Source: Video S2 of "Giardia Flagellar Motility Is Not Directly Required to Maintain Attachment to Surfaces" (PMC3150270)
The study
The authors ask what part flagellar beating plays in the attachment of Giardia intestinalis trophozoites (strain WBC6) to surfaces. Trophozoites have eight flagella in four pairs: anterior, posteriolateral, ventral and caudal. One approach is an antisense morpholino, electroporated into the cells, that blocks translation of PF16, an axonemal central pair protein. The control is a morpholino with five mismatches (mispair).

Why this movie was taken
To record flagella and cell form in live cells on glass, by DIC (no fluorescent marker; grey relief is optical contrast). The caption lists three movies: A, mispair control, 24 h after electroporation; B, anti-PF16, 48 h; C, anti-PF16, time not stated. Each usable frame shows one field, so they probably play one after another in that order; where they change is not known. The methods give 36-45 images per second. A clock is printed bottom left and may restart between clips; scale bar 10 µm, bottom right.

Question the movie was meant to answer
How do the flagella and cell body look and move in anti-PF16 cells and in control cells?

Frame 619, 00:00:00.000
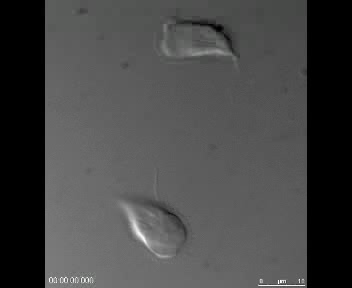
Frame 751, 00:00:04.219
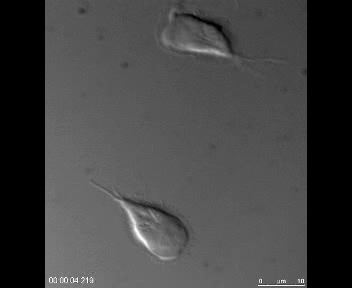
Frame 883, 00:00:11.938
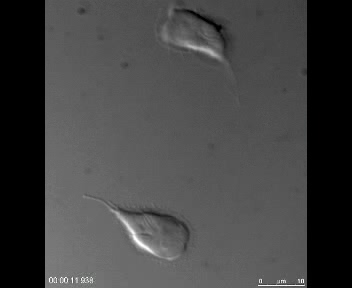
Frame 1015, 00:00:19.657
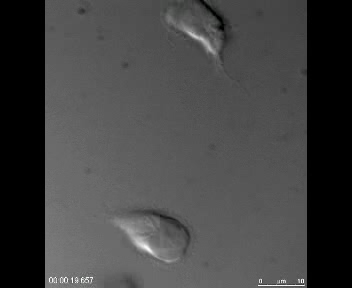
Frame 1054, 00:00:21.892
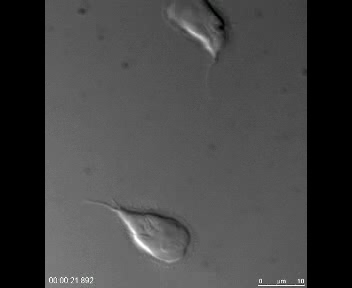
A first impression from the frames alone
A long flank filament shows mainly when the tail is raised, leaving only a short stub when the tail is down. Seen: with the tail soft (frames 619-662) a gently curved filament of about 6 µm leaves the flank. Around frame 723 a filament arches along the flank. Once the tail is sharp (frame 751 onward), only a stub of about 2 µm stands beside the caudal filament. Inference: some 'short' flagella in this clip may be full-length flagella that are foreshortened, hidden under the body or out of focus, so apparent length depends on body pose. Alternatively, the flank filament and the stub are different flagella, or the flank filament is a caudal flagellum folded forward during the lift. This matters because the clip is titled 'short, atypical flagella'.

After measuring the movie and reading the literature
Long filament and short stub are separate flagella
In one Giardia cell treated to weaken its flagella, the long thread on its side and the short stub at its tail are seen together in five sampled frames, so they are most likely different flagella, and the long thread does not reliably appear when the tail is raised.

The question is whether a Giardia flagellum that looks long when the tail is lifted becomes a mere stub when it comes down, which would undercut the clip's label 'short, atypical flagella'. There is one cell and no z-stack, so true lengths cannot be tested.

Both structures are real. A filament of 6-7 µm projects from the flank early in the clip, an 11 µm arch follows at frame 715, and a stub of 2.35 ± 0.27 µm stands by the tail in 13 traced frames. But they are not alternatives. In five sampled frames, in two episodes (687, 689, 691; 715, 717), the tail is sharp, the stub is in place and the filament is visible too. Their visible bases were 5.0 µm apart in the one frame measured. A codec check shows that the filament at 687-691 is newly drawn; frame 685, counted earlier, is withdrawn as a remnant. A long caudal flagellum is also present, so a folded caudal is unlikely.

The tail-pose link is weak. The first 'tail soft' stretch is a single frozen image. The filament passed a loose threshold in 7 of 45 soft-tail and 15 of 106 sharp-tail frames (p = 0.81). A strict one gave 6/45 and 4/106 (p = 0.07), and within the early part 6/11 and 4/28, which leans the reader's way. Yet after frame 761 the filament passed in none of 34 soft-tail and none of 78 sharp-tail frames. A flagellum sweeping past the edge early on is enough (inference), with a partial pose effect possible.

Identity is inferred. The arch is longer than a normal caudal or posteriolateral flagellum (8.1, 8.7 µm) and fits an anterior or ventral one (12.8, 13.7 µm; PMC6992383). Ventral flagella loop past the flank in the paper's Figure 2. The paper reports one caudal flagellum consistently shorter than the other after PF16 knockdown, so the stub may be that one; a partly hidden posteriolateral flagellum remains possible.

One check went against a knockdown reading: a control cell also shows a second tail filament that looks shorter than its neighbour, and its visible length changes between frames. So the general caution about single-plane length stands. For this stub, contrast drops to the floor by about 3 µm in the median of 13 frames, beside a sharp caudal, which argues against tilt but does not exclude it. Figures 1-5 and S1 do not report the pose relation. The result is ordinary: most likely two flagella, one perhaps the short caudal already in the paper.

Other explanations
1. Same flagellum changing apparent length with pose: against, 5 co-visible frames. About 4%. 
2. Filament is a caudal folded forward: against, a long caudal and the stub are both at the tail in those 5 frames; would need the stub not to be caudal. About 6%. 
3. Stub is a partly hidden posteriolateral flagellum: cannot be excluded. About 30%. 
4. Stub is a longer flagellum tilted out of focus: for, no z-stack, and in 1 control cell a second tail filament looks short in some frames and longer in others; against, the stub ends at 2.0-3.0 µm in all 13 traced frames beside a sharp caudal. About 15%, overlaps 3. 
5. Filament is anterior (about 25%) or posteriolateral (about 20%). 
6. Partial pose effect on filament visibility: for, 6/11 soft v 4/28 sharp early at the strict threshold; against, 0/34 soft frames later and no difference at the loosest threshold. About 20%; compatible with separate flagella. 
7. Codec ghosts: explain 683-685 and probably 787-799, not 687-691 or 715.

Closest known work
PMC3150270 (opened, source): unequal caudal pair after PF16 knockdown; same as a stub beside a long caudal, if the stub is caudal. PMC6992383 (opened, passages): normal membrane-bound lengths per pair in WBC6; no PF16 knockdown. PMC6737910 (abstract only): multifocal 3D imaging of beating flagella in other parasites. Searches: checks. Left as new: only that in this one cell the two structures are co-visible; no new biology.

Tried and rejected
Tail sharpness v flank ridge, Spearman +0.42: opposite to the claim but confounded by the blurred cell edge, so not used. Frame 685 withdrawn as a codec remnant. Ridge peak at 727 treated as partly edge artefact. Automatic tracing not used because macroblocks break faint filaments. Every later soft-tail bout was searched: at most faint marks at 931-935. The clip's upper cell has long caudals but no filament/stub pair. Control caudal pairs were viewed, not measured, as the clip A scale bar was not detected: roughly equal in the centre cell, unequal in the lower cell, unreadable in the upper. This goes against using an unequal pair as a knockdown sign.

